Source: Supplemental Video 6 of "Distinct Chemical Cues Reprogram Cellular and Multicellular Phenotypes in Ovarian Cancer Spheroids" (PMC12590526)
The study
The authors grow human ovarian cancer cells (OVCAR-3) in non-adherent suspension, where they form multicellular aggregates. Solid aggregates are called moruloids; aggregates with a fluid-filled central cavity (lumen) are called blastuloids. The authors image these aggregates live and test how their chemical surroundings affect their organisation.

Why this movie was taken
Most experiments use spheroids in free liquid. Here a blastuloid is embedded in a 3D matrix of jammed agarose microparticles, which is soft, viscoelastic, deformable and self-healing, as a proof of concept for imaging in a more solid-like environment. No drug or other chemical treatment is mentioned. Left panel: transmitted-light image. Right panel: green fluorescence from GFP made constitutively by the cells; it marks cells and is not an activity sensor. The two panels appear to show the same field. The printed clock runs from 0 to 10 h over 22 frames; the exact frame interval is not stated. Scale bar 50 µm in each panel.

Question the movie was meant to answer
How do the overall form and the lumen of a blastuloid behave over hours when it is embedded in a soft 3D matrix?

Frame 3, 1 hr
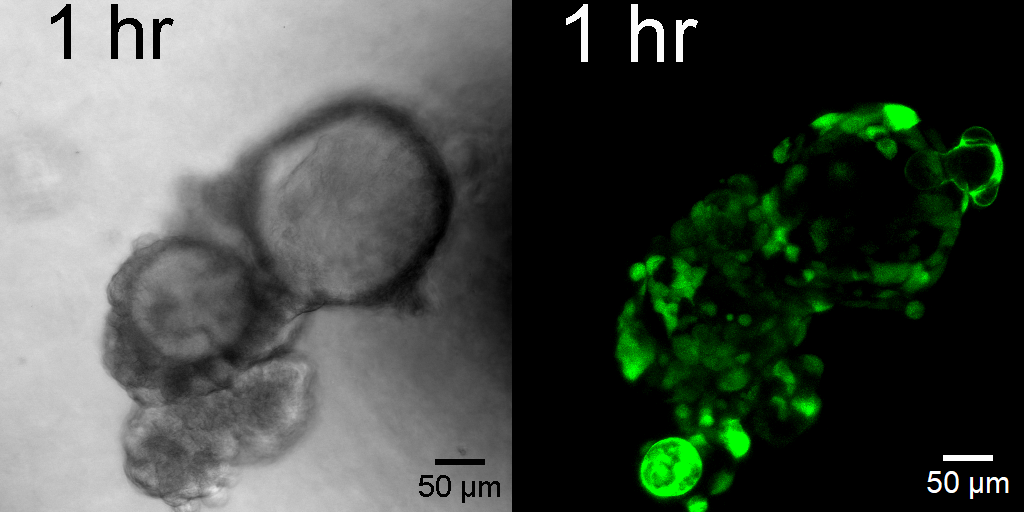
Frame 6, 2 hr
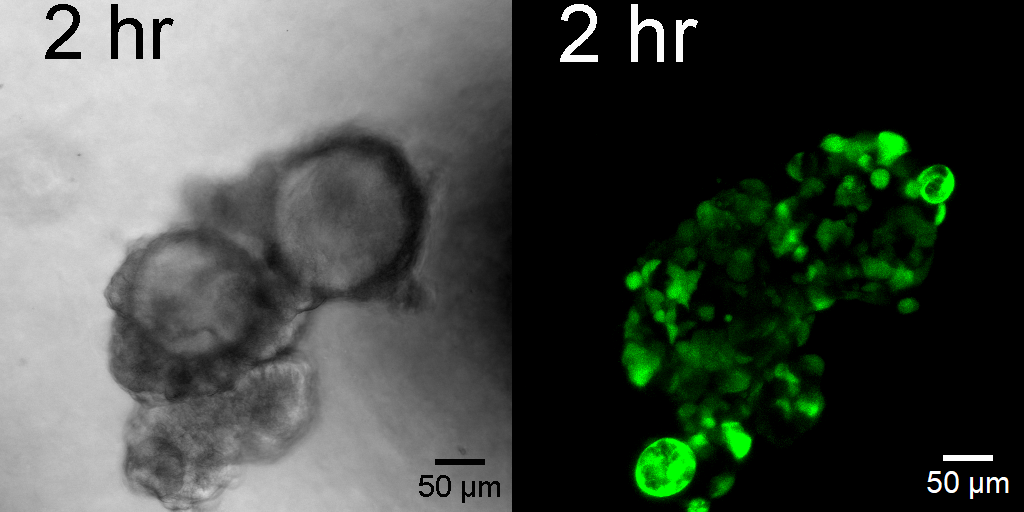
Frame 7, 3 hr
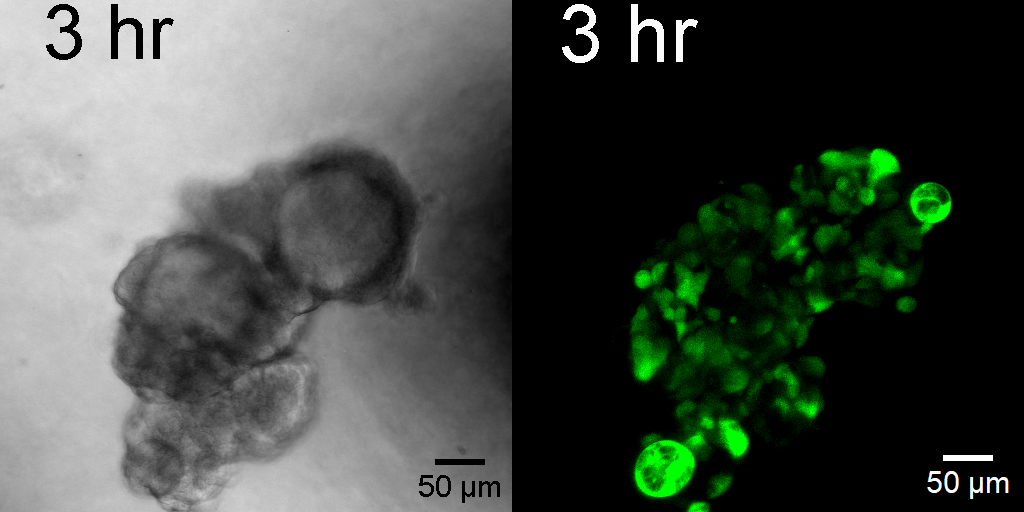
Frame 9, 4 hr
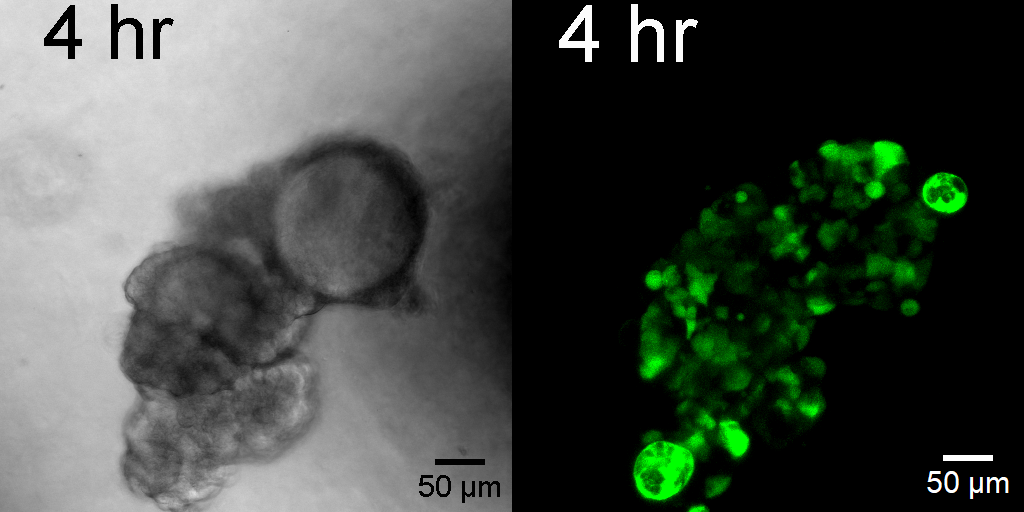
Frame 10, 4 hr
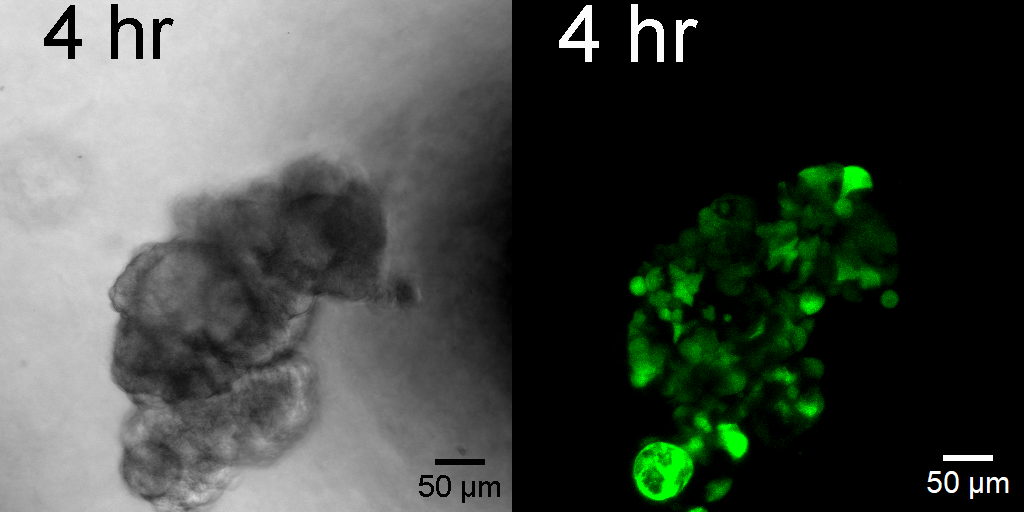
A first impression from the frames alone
Slow filling and sudden emptying without a fixed rupture size. Seen: refilling spreads over several frames (10-14 in the main lobe, 17-19 in the neighbour), while the major losses occur within one frame step (5-6 and 9-10 in the main lobe; 8-9, 13-14 and 19-20 in the neighbour). By the notes' estimates the main lumen fails near 170 µm, then near 140 µm, then holds to about 160 µm. Established: osmotically filled tissue shells such as Hydra spheroids can show slow inflation and rupture near a stretch threshold. Inference: the failure threshold here changes with wall history, or active contraction or junction opening triggers release independently of size.

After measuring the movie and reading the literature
Hollow tumour balls empty at varying sizes
Fluid-filled balls of ovarian cancer cells fill over hours and usually empty within an hour; in four cavities measured, 7 of 11 emptyings began well below the largest size that cavity reached, a pattern already visible in the source paper's plots.

The decisive test - where fluid leaves, in 3D, minute by minute - cannot be run on these files, so what triggers emptying is untested. What can be counted is size.

The embedded lobe holds a lumen of about 170 um, loses it to 114 um over two half-hour steps, regains 136 um, then almost empties in one step. It refills over hours to 156 um with no further large fall. The attached lobe falls three times, from 106, 122 and 94 um. Three of these five falls fit within one step, two do not. Drift and repeated frames are excluded.

The free-floating pair of Video 1, imaged every 10 minutes, does the same. With one rule across both movies there are 11 falls in four lumens; 7 begin more than 10% below the largest diameter that lumen held, and after 5 the lumen later grew beyond the size at which it had failed. Against a size-independent trigger, all four lumens also fall from at or near their maximum, so size probably matters but does not decide alone. One Video 1 fall takes about 110 minutes, so emptying is not always abrupt. The single acid-treated blastuloid measured never shrinks below 0.94 of its diameter within about an hour.

The source paper already states slow recovery and sharp collapse, shows dye leaving in about 20 minutes, and plots 15 free blastuloids, several falling repeatedly from unequal sizes. I found no comment on that inequality. The count above and the embedded example are all that is added.

I favour local junctional leaks influenced by both size and wall state, at about even odds. A wall that weakens and heals, active contraction, or a strain limit hidden by 2D imaging all remain; no tension, myosin or volume data exist here. The first reader's inference is neither shown nor refuted. Transfer to the neighbouring lumen is too small.

One weak lead: a swollen GFP-bright cell spans the right wall in frames 1-5, rounds up at the first main-lobe loss, and is missing from the plane at the second, without reappearing as a separate bright object. That is 2 of 2 main-lobe falls in one specimen. None of the 3 neighbour falls shows such a cell, another vacuolated ball persists throughout, the paper's tracked collapse highlights no cell loss (SI Fig. 2), and the collapse itself could have displaced the cell. Hydra spheroids, in the nearest other paper opened, rupture at fixed weak sites with visible holes; no hole was seen here.

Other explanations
1. Threshold lowered after a first break (wall history). For: 136 after 168 (main), 137 after 168 (upper), 147 after 186 (lower). Against: after 5 of 11 falls the lumen later exceeded the failed size, so weakening must heal. Needed test: many cycles with rest time varied; not available. About 20%; overlaps with the best explanation.
2. Active contraction expels fluid. For: the paper offers contractile stress as an option; slow falls exist (1 of 6 at about 110 min). Against: nothing here reports tension, and keyword reads found no myosin experiment. Untested. About 15%.
3. Fixed threshold in true wall strain, hidden by 2D diameter, changing wall and cell number. For: 4 of 4 lumens fall from or near their maximum. Against: 168 v 136 um in one lobe within about 2 h. Needs 3D. About 10%.
4. Fluid passing between lobes. Against: main loses 1.2-1.3 million um3 in a step, neighbour gains 0.1-0.2. Under 5%.
5. Drift, focus or splice artefact. Against: a check, and brightfield and GFP agree. About 1%. Half-hour sampling does exaggerate suddenness.

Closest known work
Nearest opened: PMC12590526 (source; text passages, Fig. 1, SI Figs. 1-2). Same cells and cycle, with unequal pre-collapse sizes already plotted. Left as new: only the count (7 of 11) and the embedded example.
PMC11925399 (opened by keyword): Hydra spheroids fill osmotically and rupture at actin foci, sites of highest stress. Same: slow fill, local rupture. Differs: animal, muscle fibres, holes actually seen.
PMC8358442 (opened by keyword): earlier OVCAR3 paper, 'temporally dynamic lumen'; no collapse-size result in passages returned.
PMC12238380 (opened by keyword): lumen fusion in organoids; collapse only of epiblast after injection.
Not opened, titles/openings only: PMC11247853 and PMC6993169 (repeated collapse in human blastocysts), PMC13518819 (swollen goblet cells fracture tight junctions), PMC8664257 (Hydra inflation cycles).

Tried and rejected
Unseeded tracing failed on frames 10-11 and many neighbour frames; seeded tracing used. Fluid transfer between lobes: gains too small. Cell loss as a general trigger: fails at the neighbour, 0 of 3 with a swollen cell, 1 of 3 with small rounded cells. The missing bright ball does not reappear as a separate saturated object elsewhere in the plane in frames 10-22; a second vacuolated ball at lower left persists throughout, so such a cell alone does not imply loss. Video 1 fits below about 30 um mean only 'no open lumen'; lower-lumen frames 49-61 and 97-110 excluded for fit jumps, which also drops any real fall there. The upper-lumen decline late in Video 1 (165 to 133 um) did not meet the 15%-in-30-min rule. Frame-difference checks on other movies were uninformative.

